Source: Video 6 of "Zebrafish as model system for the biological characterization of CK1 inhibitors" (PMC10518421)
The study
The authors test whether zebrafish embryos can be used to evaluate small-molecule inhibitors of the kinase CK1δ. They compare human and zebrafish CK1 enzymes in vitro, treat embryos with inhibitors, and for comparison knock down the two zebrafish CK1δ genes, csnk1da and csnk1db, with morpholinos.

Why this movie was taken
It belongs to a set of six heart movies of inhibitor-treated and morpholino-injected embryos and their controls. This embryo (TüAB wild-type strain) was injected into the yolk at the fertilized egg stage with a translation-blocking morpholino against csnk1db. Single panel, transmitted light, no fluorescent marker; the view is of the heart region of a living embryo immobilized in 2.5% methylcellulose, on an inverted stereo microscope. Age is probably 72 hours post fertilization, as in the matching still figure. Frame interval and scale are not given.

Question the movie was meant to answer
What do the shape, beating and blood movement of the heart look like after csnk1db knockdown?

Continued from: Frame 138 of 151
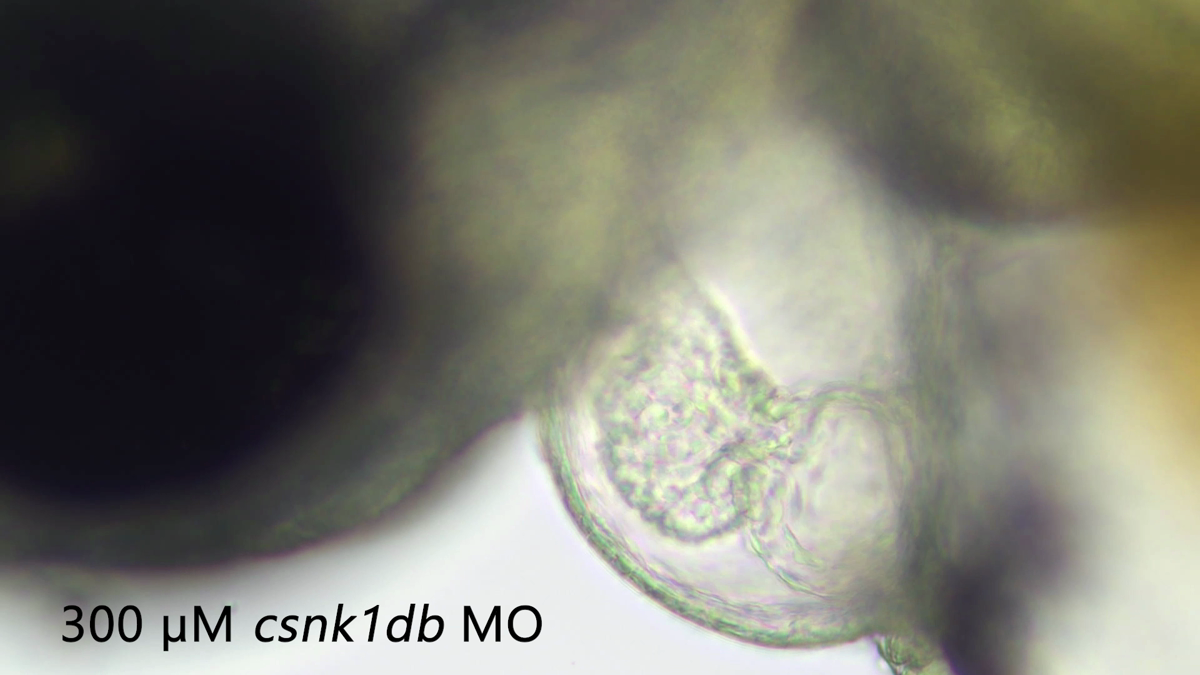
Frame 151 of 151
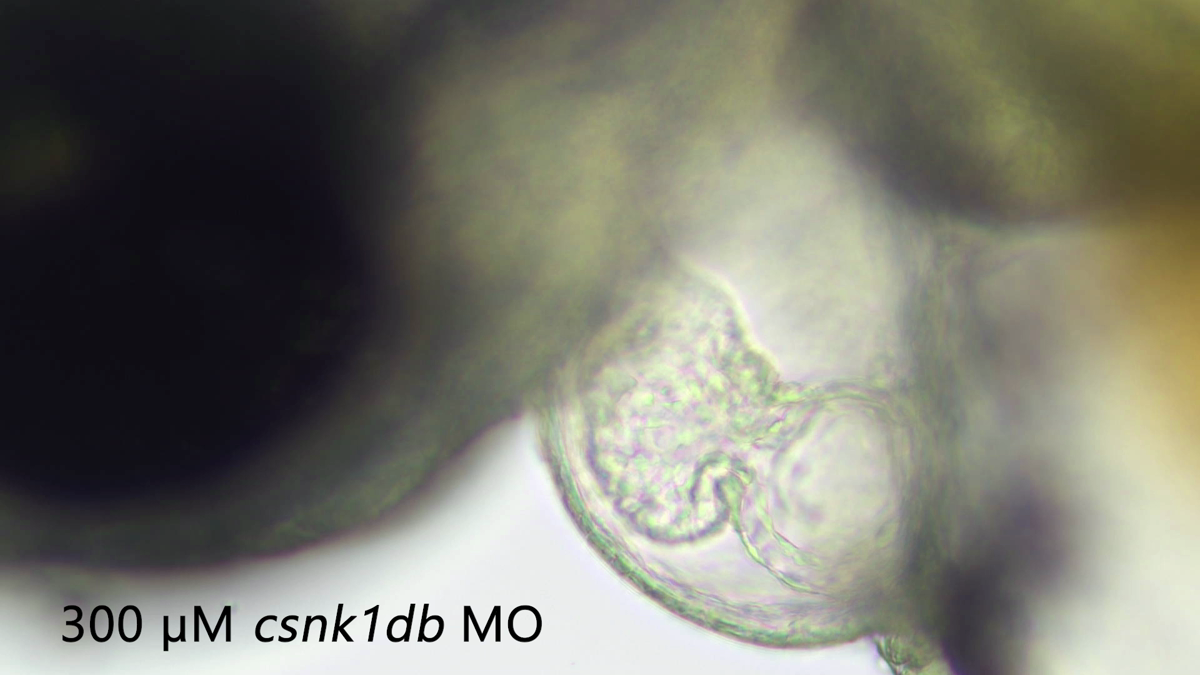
The csnk1db-morphant heart finishes as it began, with an intact, regular beat. The interval covers one full cycle plus the start of the next. The ventricle relaxes, the atrium empties into it, the canal folds meet, and the ventricle shortens again. It ends in early relaxation, close to its state eleven frames before, so the period of about 10.5 frames holds to the end.

Midway through filling, the atrium is still round but already smaller, with its lower wall raised and its contours nested, before it collapses into a crumpled wall. Atrial contraction therefore probably overlaps the later part of the first step of ventricular filling, adding its push to ventricular suction.

Over roughly fourteen beats, this embryo shows coordinated chambers and working canal folds, but a persistently wide clear space around the heart that fits pericardial oedema, and no visible red cells in either chamber. Knockdown might affect red-cell number or entry into circulation, but morpholino toxicity could do the same; one embryo without a rate calibration, rescue or knockdown check cannot show which.

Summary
The zebrafish heart pumps by passing each contraction from a thin-walled atrium, through the atrioventricular canal, to a thicker ventricle. In this csnk1db-morphant embryo the sequence repeats about fourteen times, every 10.5 frames; without the frame interval this cannot be converted to a heart rate.

In the first beat, the ventricle starts relaxing around frame 3, the atrium squeezes by frame 6, the canal folds are pinched together by frame 8, and the ventricle has shortened by frame 11 while the atrium reopens. Ventricular filling starts before the atrium's final collapse, so ventricular relaxation and early atrial contraction probably both contribute.

Later beats keep this order. The ventricle narrows by a little over a quarter in every beat, with the same range of widths early and late, and there are no dropped beats, marked irregularity or progressive dilation. The movie ends at frame 151 with the ventricle relaxing again. No red cells appear in either chamber, so fluid movement is inferred from the walls.

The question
The movie answers the question partly. The two chambers are distinct and joined by a narrow canal. They lie in line, with little overlap, whereas the control-morpholino heart is more compact; looping may be incomplete, but the viewing angles differ. The full ventricle nearly reaches the pericardial wall on the head side (frame 8), yet a wide clear space stays open between the heart's dorsal side and the yolk in every phase. Clear fluid fills roughly 44% of the pericardial outline at peak filling, against roughly 28% in the control, so pericardial oedema is likely and not clearly mild.

Beating is clear: frames 3 to 11 show coordinated, one-to-one contraction that stays regular. The control heart beats every 10.4 frames of its own file, so the rate is similar if both were filmed at the same speed, which is not stated.

Blood movement is abnormal in one respect: the control heart fills and empties a dense mass of red cells, the csnk1da morphant moves sparser ones, and this heart shows none. Whether plasma is ejected remains inferred, because the outflow is blurred.

These are single embryos. csnk1da compensation or incomplete knockdown could explain the preserved beat, and morpholino toxicity could explain the defects.

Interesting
First, both chambers lack visible red cells throughout. The filling ventricle becomes paler here but deepens in colour in the control, so poor contrast is unlikely. Few red cells may form, or they may be held outside the circulation. I am fairly sure of the absence, but unsure of its cause. Bloodless embryos can still pattern their heart chambers normally [PMC2773122], so a good beat does not argue against a blood defect. Tail-vessel imaging, a gata1 reporter and o-dianisidine staining, with control and rescued embryos, would separate these.

Second, the relaxed atrium has a contour inside its outer wall, perhaps endocardium separated from muscle by cardiac jelly. Persistent jelly could indicate delayed maturation, or be normal at this age. Confidence is low, since overlapping walls could look similar. Myocardial and endocardial reporters with hyaluronan labelling, in age-matched controls, would test it.

Third, the canal folds meet before obvious ventricular shortening, and the atrium widens as the ventricle shrinks. Canal muscle may begin closure, and the ventricle may help pull the atrium open. I am fairly sure of the timing, less of the mechanism. High-speed calcium imaging with particle tracking could test both and reveal any backflow.

